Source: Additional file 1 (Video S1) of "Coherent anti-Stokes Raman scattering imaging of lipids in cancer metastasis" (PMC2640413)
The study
The authors implant M109 lung carcinoma cells under the skin of the hind leg of Balb/c mice, feed the mice a lean or a high fat diet, and examine how excess lipid relates to tumour growth and spread, in mice and in cell culture.

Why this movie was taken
It illustrates intravital flow cytometry, used to look for tumour cells in blood. The mouse was on the normal (lean) diet, 4 weeks after implantation. The M109 line carries a plasmid expressing both GFP and RFP; requiring both signals is meant to reject autofluorescence. A superficial microvessel about 8 µm in diameter was imaged (in the ear, per the paper's methods) in an anaesthetised mouse. Three panels, apparently the same field: left, GFP (green); middle, RFP (red); right, transmitted light (blue). Raw, unprocessed data. Acquired at about 4 frames per second; the caption gives a 2 min window, but the 171 frames would cover only about 43 s at that rate, so the exact timing is uncertain. No scale bar or clock is mentioned.

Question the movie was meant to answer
Do signals present in both the green and red channels appear in the imaged field, and if so when, where and for how long?

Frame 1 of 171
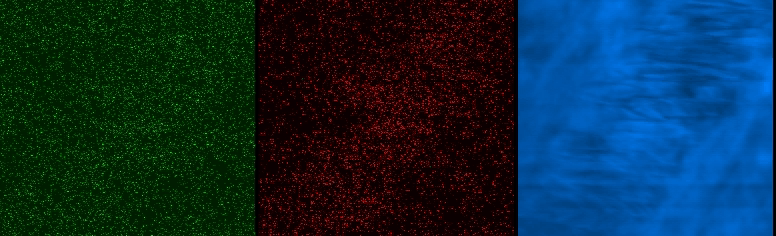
The system is a small blood vessel in the skin of a living mouse, probably in the ear, far from the M109 lung carcinoma growing under the skin of the hind leg. A tumour spreads through blood when cells detach, enter vessels and survive transport. Any that reach this site should carry both GFP and RFP, whereas an autofluorescent cell or debris is less likely to be bright in both. The movie therefore asks whether tumour cells are circulating four weeks after implantation in a lean-diet animal. Mouse red cells, about 6 µm across, normally squeeze through an 8 µm vessel nearly in single file. A carcinoma cell is typically larger, so it would probably have to deform and could slow or lodge.

Blood appears to be flowing now: in transmitted light, a diagonal band of tissue is broken into fine streaks, as expected when red cells move while the laser scans line by line, and smoother tissue flanks it. Neither GFP nor RFP marks a cell; both show only scattered speckle. The RFP channel's speckle is somewhat denser along roughly the same diagonal, which is probably weak autofluorescence or background from the vessel region, since GFP shows no matching compact body. The vessel contains no detectable tumour cell at this moment.

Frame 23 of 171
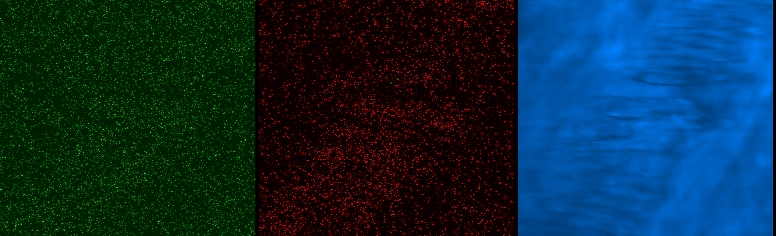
Blood keeps flowing, and it already carries objects that emit strongly in both channels. A quarter of a second after the start (at 4 frames per second), a thin streak in the upper-middle vessel stands far above background in RFP and GFP. At 2 seconds a bright pair lies in the lower vessel near one edge, with a weaker pair above it. Two more bright pairs cross the upper-middle and middle vessel at 3.5 and 4.75 seconds, and fainter ones fall between. Each bright pair is absent a quarter of a second before and after, and none is left now, so nothing has lodged.

The flattened shapes fit bodies moving during the line scan. They are candidate M109 cells, since both markers are clear. However, each spans only about a fifth to a third of the vessel's breadth, roughly 2 to 3 µm if the vessel is 8 µm wide. That is narrow even for a red cell, so small blood-borne particles, or only the brightest part of a cell, are also possible. The RFP-channel haze shifts in patches along the vessel, so blood probably carries part of it.

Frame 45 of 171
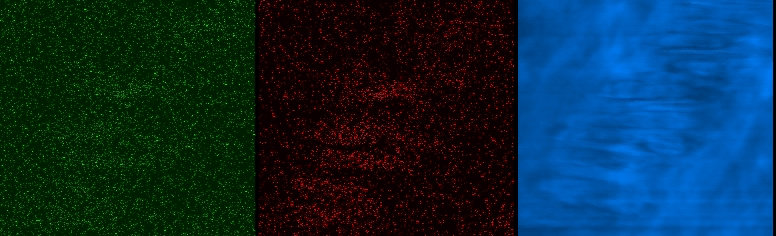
Blood continues to stream, and after a quieter start to this interval it delivers three distinct paired signals within about a second. At 7, 7.75 and 8 seconds (at 4 frames per second), thin streaks cross the upper vessel in both RFP and GFP. The last is the strongest, especially in GFP, and a weaker, broader pair lies in the middle vessel at the same moment. None persists into the next frame. In other mouse capillaries, blood moves at hundreds of micrometres per second, so freely carried bodies should cross this small field within one frame; the three are probably different objects.

Since then, weak RFP-channel bands have changed position in every frame, several with a faint GFP counterpart, including one in the middle of the vessel now. The two channels brighten together, and the bands tend to lie where transmitted light is darker, which favours crowded blood cells as a source, through autofluorescence or bleed-through. Faint signal in both channels is therefore common here, so an M109 candidate needs to be compact and clearly brighter than these bands. No cell has lodged.

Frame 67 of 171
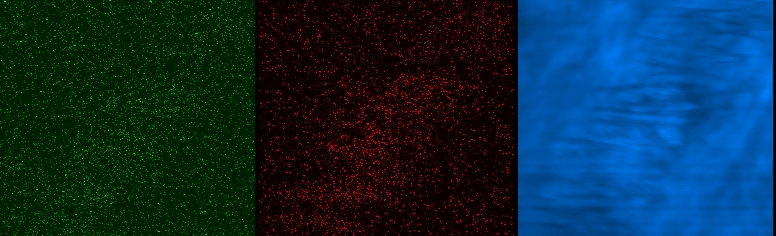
The vessel carries a run of paired signals, brightest at about 13.75 seconds (at 4 frames per second), when a compact RFP streak with a short GFP partner lies in the lower half. Weaker pairs come at 11.75 seconds in the middle to lower vessel, 12.5 seconds near the lower end, 13 seconds in the upper-middle vessel and 14.25 seconds higher up. The brightest is absent a quarter of a second before and after, so it passed through without lodging. The 11.75 second pair follows a broader, weaker band at nearly the same place, which may be chance in blood that streams this fast. These fit M109 cells carried by flow, but also strongly autofluorescent blood cells or bleed-through.

The RFP-channel bands keep changing position, as ordinary blood contents would. Along one edge of the vessel, transmitted light shows a rounded outline at the moment of the brightest pair and a rounded bright body now. Neither has a matching fluorescent spot, and both look less smeared than the moving red cells. They may be unlabelled leukocytes near the wall, though the outline was gone a quarter of a second later and a contour of the wall itself is possible.

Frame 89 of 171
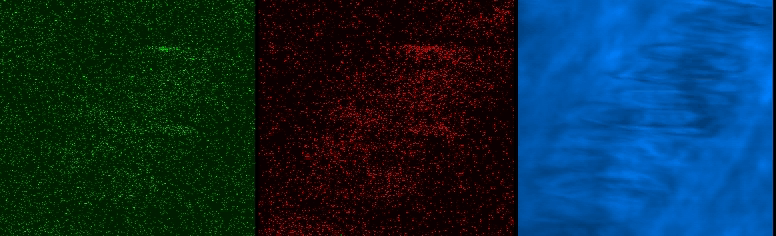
The flowing blood delivers three bright paired signals in three successive frames. At 20.25 seconds (at 4 frames per second), a wide, thin streak in the upper-middle vessel, toward one side, stands out in both GFP and RFP. At 20.5 seconds a compact body shines near the lower end, and at 20.75 seconds a thin streak lies at the upper end. Each is absent in the frames either side, so none lodged. Their order along the vessel, middle, lower end, upper end, is not the steady progress of one body, so they are probably different objects. A weaker pair lies in the upper vessel now, at 22 seconds.

Clear GFP makes M109 cells more plausible, but bleed-through or autofluorescent blood cells remain possible. The thin streaks are only a few scan lines deep, as expected of bodies swept past the laser very quickly; the one near the lower end is deeper, so it may be slower. Even the widest spans less than half of the vessel's breadth, about 3 to 3.5 µm in an 8 µm vessel, much less than a carcinoma cell should fill. Transmitted light shows no distinct body at the first streak.

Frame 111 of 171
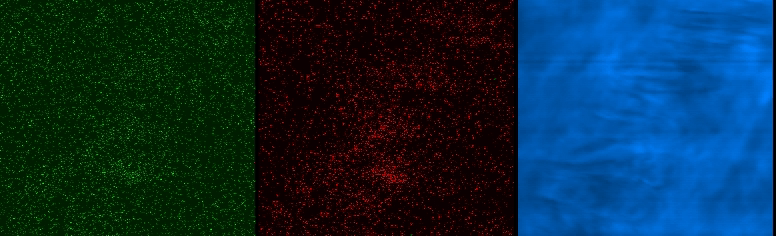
The blood keeps streaming and carries several more objects that emit in both channels. At 22.25 seconds (at 4 frames per second), a broad, thin pair crosses the lower vessel. At 25 seconds a compact pair lies along one edge of the middle vessel, and at 25.5 seconds a thin bright streak crosses the upper end, followed a quarter of a second later by a fainter one in the upper vessel. Now, at 27.5 seconds, a compact RFP spot with a softer GFP patch sits in the lower half. At nearly the same place, transmitted light shows a faint, curved outline, the first hint of a body behind a paired signal. This spot is softer and deeper along the scan than the thin streaks, so it may be moving more slowly or be larger. An M109 cell or a leukocyte would fit; the weak GFP cannot separate them.

Just before this, a smooth, bright stretch opened in the lower vessel, probably a gap with few red cells. It did not fluoresce strongly, which fits blood cells rather than plasma as the main source of the weak bands.

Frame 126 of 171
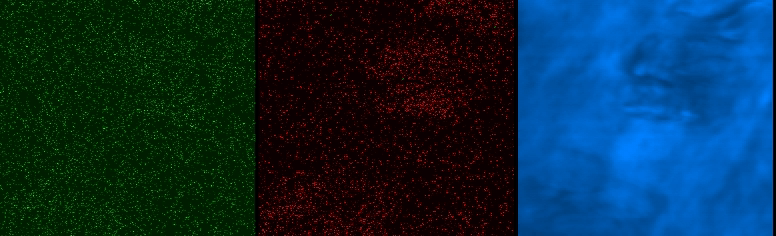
The blood is passing through the vessel unevenly, and a pause in its cell supply now helps show where the weak fluorescence comes from. A smooth, bright stretch, probably plasma with few red cells, occupies the middle to lower vessel. Cells in the last two frames look rounder and less streaked than at any other time so far, so flow has probably slowed briefly. The RFP-channel signal is low in the gap but forms a patch over the crowded cells above and another near the darker lower end, so blood cells are its likely carriers, through weak autofluorescence or scattered light.

Two earlier moments support this. At 29 and 30.25 seconds (at 4 frames per second), an RFP patch with weak GFP lay over dark, rounded cells along one side of the middle to lower vessel. Two more paired signals passed: a small RFP spot with very faint GFP in the upper vessel at about 30 seconds, and a wide streak in both channels across the middle at about 30.5 seconds. The second overlaps a diffuse RFP band, so ordinary blood cells suit it as well as an M109 cell. None persists, so nothing lodged.

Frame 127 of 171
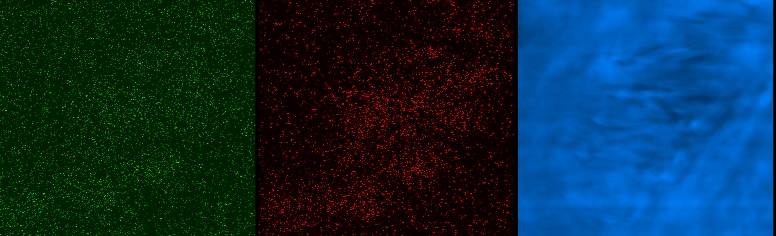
Red cells have refilled the plasma gap within a single frame, about a quarter of a second at 4 frames per second, so the gap was a brief break in cell supply and not a blockage. Crowded cells now occupy the middle and lower vessel where transmitted light was smooth. They are still rounder and less smeared than usual, so flow is recovering but is probably still slower than average. The gap was roughly one vessel width long, so clearing it needs at least some 30 µm/s, a lower limit compatible with ordinary capillary flow. The direction cannot be read from this one step.

The RFP-channel signal has risen in the same stretch as the cells returned, which supports blood cells, rather than plasma, as the source of the bands, whether by autofluorescence or scattered light. GFP also rises faintly in the lower vessel, partly matching RFP, but both patches are diffuse. I would not call this an M109 cell.

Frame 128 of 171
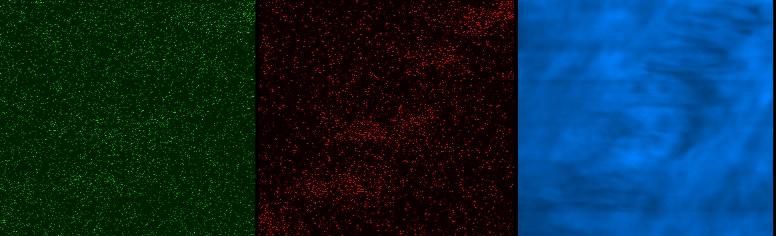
The blood remains in motion, and its cells now seem to pass in clusters separated by sparser stretches. The broad RFP-channel haze of the previous frame has given way to separate bands, at the upper end, in the upper vessel, across the middle and near the lower end. Three of these lie over streaked, crowded cells, which fits blood cells as their source. The middle band fits less well: it falls in a brighter, smoother stretch with only faint rounded shapes, so crowding alone does not set the signal. A few leukocytes there, or fluorescence less absorbed by red cells, could explain it.

A dark curved contour borders this stretch along one side. It could be the edge of a larger or slower cell, but the vessel wall or a packed red-cell edge is equally plausible. GFP rises diffusely at the upper end and is barely above background in the middle, so no compact pair suggests an M109 cell. The quick return of a sparser stretch points to uneven cell supply rather than obstruction.

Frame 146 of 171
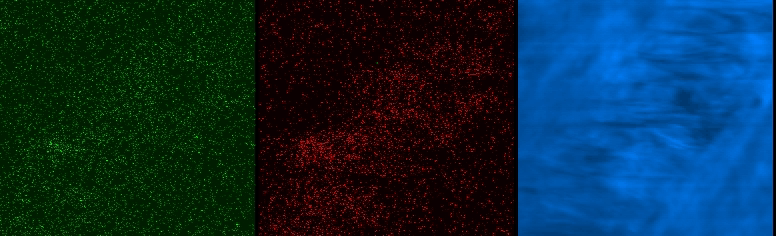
The blood keeps moving unevenly and carries some of the brightest paired signals of the recording. At 33.5 seconds (at 4 frames per second), a compact body in the middle vessel shines in both RFP and GFP. A thinner pair follows at 33.75 seconds in the upper-middle vessel, then a very bright one in the lower vessel at 34.25 seconds and a slanted streak there at 35.25 seconds. None is present at its position a quarter of a second before or after. A weaker pair lies along one side of the lower vessel now.

The streaks at 34.25 and 35.25 seconds lean across the vessel's slope, as does the finer texture of moving cells and haze. A body drifts sideways while successive scan lines cross it, so this lean fits flow toward the upper end, if the lines were scanned from top to bottom. Its steepness suggests a few hundred micrometres per second.

At 33.25 seconds a soft RFP patch with faint GFP overlay dark, rounded bodies, so ordinary cells also carry some signal. The dark curved contour I noted at about 32 seconds recurs along the same side, which favours the vessel wall over a passing cell.

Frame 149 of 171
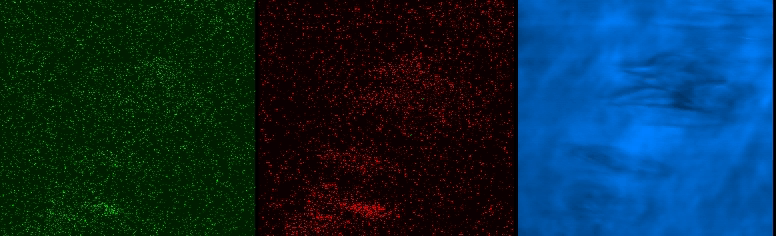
The blood now separates into clusters of cells with a plasma-rich gap between them, and its weak fluorescence follows the clusters. Diffuse RFP-channel patches overlie the crowded cells in the upper vessel and the smaller group below, while the smooth stretch between them is dim. Half a second earlier, at 36.5 seconds (at 4 frames per second), a broad patch in both RFP and GFP also lay over dark cells in the lower vessel. Both observations favour blood cells as the main source of the haze, although the uneven match at about 32 seconds still needs another explanation.

At 37 seconds, a compact, bright RFP streak with a clear GFP partner appears near the lower end. It was absent a quarter of a second earlier, so it has just arrived. It is one of the better M109 candidates, but transmitted light shows only vague rounded outlines nearby, and a leukocyte or bleed-through remains possible.

A dark patch in the upper-middle vessel stays at roughly the same place while the streaks around it change. It is probably wall or overlying tissue, perhaps deepened now by crowded cells; no compact paired signal marks it as a lodged tumour cell.

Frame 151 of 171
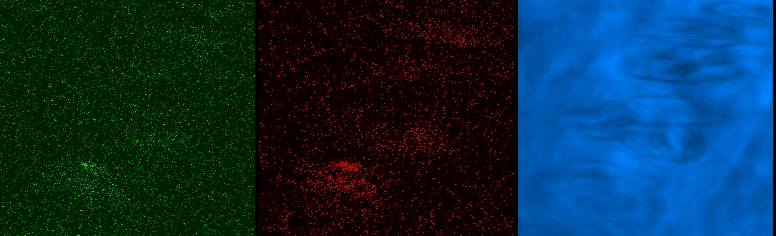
The blood keeps refreshing the vessel's contents, with paired signals in three consecutive frames, from 37 to 37.5 seconds (at 4 frames per second). The candidate near the lower end left within one frame as an RFP streak with a GFP partner appeared at the upper end. Now a compact RFP body with weaker GFP sits in the lower vessel. At a few hundred micrometres per second, blood would clear a field this short in a small fraction of a frame interval, so the three are most likely separate arrivals.

This body lies in a smooth, sparsely filled stretch, so a single fluorescent body fits better than crowded red cells, though no clear outline shows. At typical capillary flow, three separate tumour cells in about half a second would imply roughly 10⁸ per millilitre. Balb/c mice in another study had only about 1.5 × 10⁶ white cells per millilitre (PMC11641541). The pairs therefore probably include ordinary blood components smaller and commoner than leukocytes.

The dark patch I called probable wall is shallower but still there, which favours fixed tissue with passing cells over it.

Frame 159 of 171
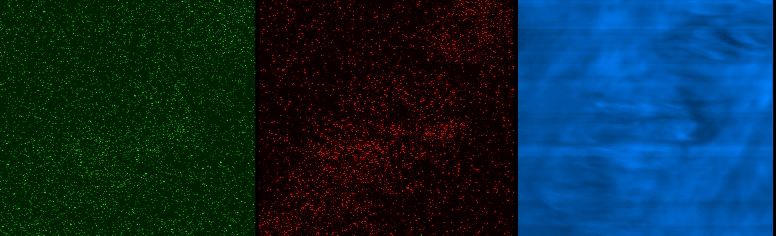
The blood returns to carrying only diffuse, weak signal, after three paired signals in quick succession. The bright RFP body in the lower vessel was gone one frame later, so it was swept on rather than lodged. Over the next two seconds or so (to about 39.5 seconds at 4 frames per second), RFP-channel bands change position every frame. A small spot and a thin streak in the upper vessel have only faint GFP partners, too weak to identify M109 cells.

A broad RFP haze with slight GFP now fills the middle and lower vessel, where transmitted light resolves few distinct cells. Similar mismatches occurred earlier in this interval, so my link between haze and crowded cells is looser than I suggested. Cells above or below the focal plane could contribute without showing outlines.

The dark curved contour beside the mid-vessel fades and returns at nearly the same place. This suggests a wall contour intermittently altered by passing cells, though successive cells remain possible.

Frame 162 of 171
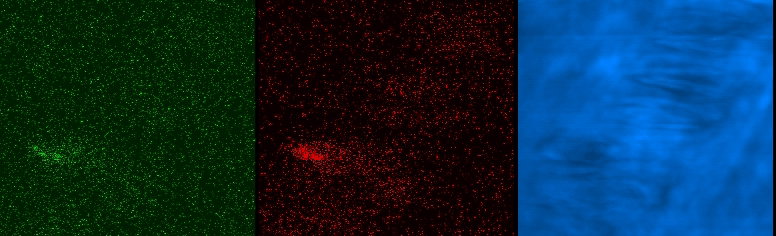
The blood now delivers one of the brightest M109 candidates. At about 40 seconds (at 4 frames per second), a compact RFP body with a clear GFP partner appears along one side of the lower vessel, where neither marker stood out a frame earlier. It partly overlaps a dark, streaked patch in transmitted light, so it may travel with or beside a cluster of red cells. That position near the edge would also suit a leukocyte close to the wall, and bleed-through from RFP remains possible. It spans about a third of the vessel's breadth, small for a carcinoma cell.

Two weaker pairs preceded it: a small one near the lower end that vanished within a frame, then a thin streak at the upper end. An upper pair followed one frame later by a lower one also occurred at about 37 seconds, but the opposite order occurred there and at about 20.5 seconds too. At the likely flow speed none of these need be the same object, so their order does not show the flow direction. Whether the new body moves on cannot yet be judged.

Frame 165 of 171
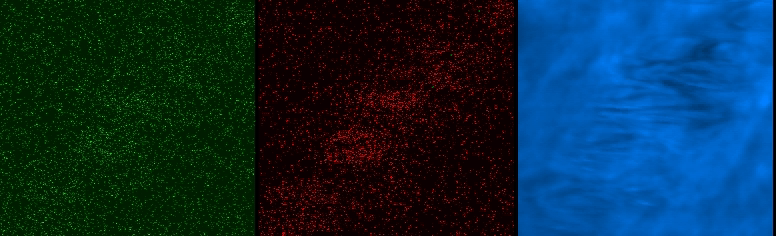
The blood carried the candidate M109 cell out of its position in the lower vessel within one frame, about a quarter of a second, so it did not lodge. At about 41 seconds (at 4 frames per second), a paired signal coincides with visible cells in the upper vessel: a compact RFP patch with a faint GFP partner overlies rounded, elongated outlines. This supports cells as carriers of the signal, but the weak GFP and several outlines suit clustered red cells or a leukocyte as well as a tumour cell.

That patch is gone now, and red cells have refilled a smoother, sparser stretch in the middle vessel. Two broad RFP patches with faint GFP accompany them. Their diffuse shape fits ordinary blood contents, and blood this fast should already have carried the upper object away, so they are probably new arrivals.

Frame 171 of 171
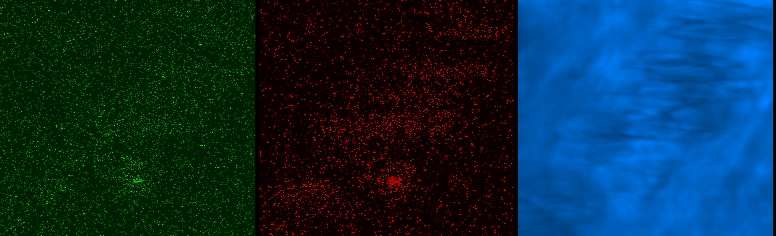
The blood carries one last good M109 candidate as the recording ends. At about 42.5 seconds (at 4 frames per second), a compact, bright RFP body with a clear GFP partner appears along one side of the lower vessel, where neither marker stood out a quarter of a second earlier. It lies in a smooth, sparsely filled stretch, so a single fluorescent body fits better than crowded red cells, but transmitted light shows no clear outline. It is only about 1 µm wide if the vessel is 8 µm, far too small for a whole carcinoma cell in focus. Whether it moves on is not recorded.

Before it, the blood kept streaming, with shifting RFP haze. At about 41.5 seconds, when cells looked rounder and flow had probably slowed, a small, ring-like outline in the mid-vessel coincided with a faint RFP spot but no distinct GFP. It looks small for a carcinoma cell, so a red cell is more likely.

Overall, compact paired signals occur again and again, and those that could be followed left within about a frame. Their number and small size make it unlikely that most are M109 cells, though a few could be; no lodged cell was seen.

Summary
A small skin vessel carries blood past the laser, so any M109 cell shed from the leg tumour should cross as a brief signal in both GFP and RFP. Red cells streamed throughout, smeared into streaks by the line scan. Their supply was uneven: flow probably slowed at about 31 seconds, and a smooth, probably plasma-rich stretch then refilled within one frame (times assume 4 frames per second; the caption's 2 minutes would stretch them nearly threefold).

Weak haze filled the vessel in both channels and shifted every frame. It tended to lie over darker, crowded cells, so blood cells probably carry much of it. Compact signals in both channels rose above it from the first second to the last frame, brightest at about 0.25, 2, 3.5, 4.75, 8, 20.25 to 20.75, 33.5, 34.25, 35.25 and 40 seconds. The bright ones left their positions within a frame, and none lodged; the last appeared in the final frame, so its fate is unknown. Streaks and texture lean in a way that fits flow toward the upper end at a few hundred micrometres per second, if lines were scanned from top to bottom.

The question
Yes, signals present in both channels appear, and only along the vessel. About 40 clear pairs occur in 38 of the 171 frames; none appears outside the vessel, and none survives when the two channels are compared at different times. They occur at the upper end (frames 33, 84, 103), in the middle (2, 15, 20, 82, 135) and in the lower vessel (9, 83, 138, 142, 151, 162, 171). Frame 1 has none. The bright pairs checked were visible in one frame each, roughly 0.25 seconds or less.

When and for how long are limited by the frame rate and uncertain timing. The movie does not establish that the objects are M109 cells.

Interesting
1. The pairs are too frequent and too small to be mostly tumour cells. At the speed suggested by the streaks they would number a few times 10⁷ per millilitre, whereas Balb/c mice in another study had about 1.5 × 10⁶ white cells and 4 × 10⁸ platelets per millilitre (PMC11641541). Most are 1 to 3 µm wide if the vessel is 8 µm, nearer a platelet than a carcinoma cell. I am fairly confident that most are not M109 cells, but not of what they are: platelets or their clumps, other small particles, or bright parts of leukocytes, whose autofluorescence is stronger in innate cells (PMC8880312). Tumour-free mice, single-colour controls, and platelet and leukocyte labels would test this.

2. The haze moves with the blood and tends to follow cell clusters (compare the gap and crowded cells in frame 126). GFP and RFP rise and fall together in it, so broad autofluorescence or bleed-through probably contributes, and requiring both channels may reject less than intended. I am confident that it changes, but unsure of its source. Emission spectra, labelled red cells and a plasma dye would separate these.

3. Red cells arrive in clusters separated by sparse stretches (frames 126 to 128 and 149). Uneven splitting at upstream branches or brief leukocyte slowing could cause this. I am moderately sure of the gaps, but not their cause. Fast line scans along the vessel and its upstream branch, with labelled leukocytes, would test it.

